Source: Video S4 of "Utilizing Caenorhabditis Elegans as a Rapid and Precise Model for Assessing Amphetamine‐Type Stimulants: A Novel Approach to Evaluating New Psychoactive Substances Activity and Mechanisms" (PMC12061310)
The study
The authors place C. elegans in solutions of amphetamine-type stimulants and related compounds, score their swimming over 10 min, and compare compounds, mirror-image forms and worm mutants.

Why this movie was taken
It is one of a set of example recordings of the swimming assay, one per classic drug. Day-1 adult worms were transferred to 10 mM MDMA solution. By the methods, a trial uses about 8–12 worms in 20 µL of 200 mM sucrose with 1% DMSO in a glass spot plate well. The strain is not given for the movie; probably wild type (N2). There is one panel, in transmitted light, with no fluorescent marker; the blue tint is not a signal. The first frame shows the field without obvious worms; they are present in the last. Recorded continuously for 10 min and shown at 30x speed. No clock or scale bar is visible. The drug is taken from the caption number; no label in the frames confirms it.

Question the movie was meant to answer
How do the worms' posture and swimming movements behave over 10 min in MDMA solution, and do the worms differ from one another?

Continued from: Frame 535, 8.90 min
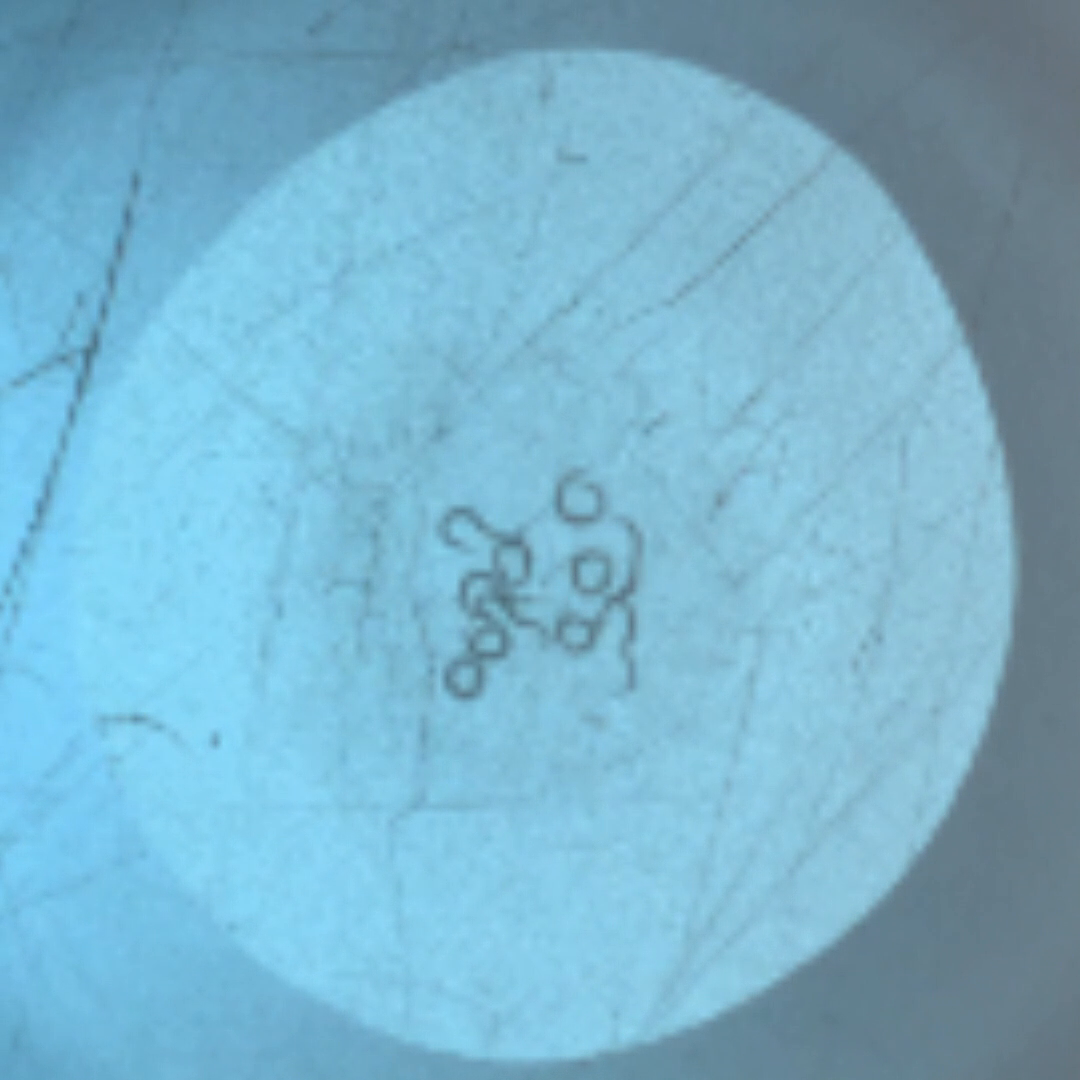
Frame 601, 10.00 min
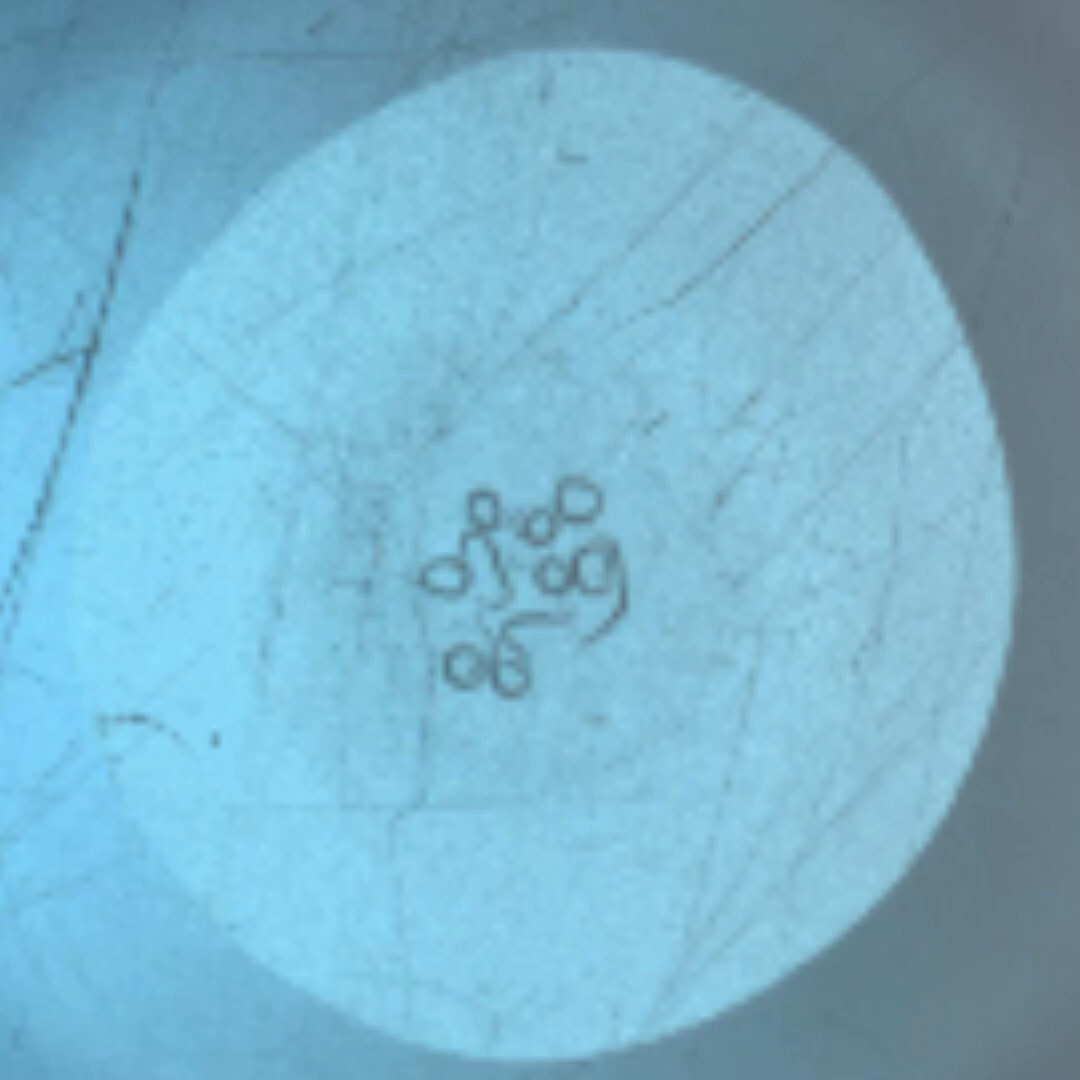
Most worms are still coiled at the end of the recording, with about eight closed or nearly closed loops after peaks of about nine or ten. The coiling therefore persists near its maximum, without visible recovery, and the group has become much stiller: about 85% of the worms' outline stays put over two seconds, against about half in the first four minutes. At least five of roughly eleven worms now nearly hold their posture: the far-side ring, the broad C around it, the spiral beside them, and two touching rings at the group's edge. The spiral extends one end for about half a minute and then closes again, so that worm's muscle remains active; the ring and the C show no such movement and are the best candidates for paralysis.

Other worms still pass through hooks and S-shapes, so paralysis is partial and unequal. Swimming has given way first to intermittent one-sided bending and then, worm by worm, to held bends. MDMA probably disturbs the circuit's reversal or propagation of bends, through amine or acetylcholine signalling. Without vehicle controls or mutants, neither the cause nor the target can be assigned, and beat rate remains unmeasured.

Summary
Swimming depends on cholinergic motor neurons contracting body-wall muscle on one side while GABAergic neurons relax the other; dopamine and serotonin modulate this rhythm. No worms were recognisable at 0.00 min. They were released at about 0.07 min, and by 0.10 min about ten showed arcs and hooks at independent phases. One worm closed into a small ring by 0.17 min and reopened, before much drug had probably entered. Coiling then fluctuated: about six loops at 2.97 min, three at 3.97 min, five two seconds later, and eight at 6.37 min. From then on it stayed high, with partial releases, and about eight loops remained at 10.00 min. Movement also fell: about half of the worms' outline stayed put over two seconds in the first four minutes, about two thirds at 5.1–6.4 min and about 85% in the last minute, although crowding inflates these values. Many worms re-opened into S-shapes or hooks, so their muscles could contract on both sides. The circuit probably failed to reverse or propagate bends, at first intermittently, through altered amine or acetylcholine signalling. By the end at least five of about eleven worms nearly held their posture, in sustained contraction or paralysis. The movie cannot identify the target.

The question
The movie answers the question partly. In the solution labelled MDMA, the worms changed from varied open bends (0.10 min) to predominantly coiled postures (6.37 and 10.00 min), with temporary loosening such as at 3.97 min, and became progressively stiller after about 4–5 min. They did differ. One worm probably kept at least part of its body coiled in nearly the same place from about 1.2 min to the end. The small edge ring opened at 5.17, 5.23 and 7.27 min but otherwise stayed closed. The far-side ring and the broad C around it barely changed after about 6 min, while others wound and unwound within seconds. Crossing bodies make identities probable at best. Swimming speed is not answered, because frames two seconds apart miss several normal beats. The movie alone does not show that MDMA caused the coiling, because it has no vehicle control. Two outside comparisons help: in earlier work wild-type larvae swimming in 200 mM sucrose did not become paralysed in 10 min (PMC5972276), and in this paper's movie of worms on agar with MDMA most worms also wound into small, still rings. Swimming and its fatigue are therefore not needed for coiling. In the paper's amphetamine and MDA swimming movies movement almost ceased within about five minutes, and many worms ended in more open postures.

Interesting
1. A tight ring appeared about six seconds after release (0.17 min). Sensory neurons exposed to the solution, handling or immersion itself might start coiling before much drug enters the body. The timing is certain, the cause is not. Compare vehicle, lower doses and sensory-defective mutants, and measure drug uptake.

2. Several worms looped one end while the rest stayed extended (4.00 and 8.90 min), and the worm with the long-held coil swung one free end while the other stayed curled (2.97–3.97 min). Bend reversal might fail locally, perhaps in head or tail circuits. Confidence is moderate, because crossing bodies can mimic this in the crowded cases. Film single worms at high magnification, establish head and ventral side, and image calcium in dorsal and ventral muscle. This would also show whether coils favour one side.

3. Two free worms carried several bends at once near 7.63 min. This could be a shift toward dopamine-favoured crawling, or merely coils opening. Confidence is low. Record single worms at full frame rate to measure bend wavelength and frequency, and compare wild type with *cat-2*, *dat-1*, *dop-3* and *mod-5* mutants.

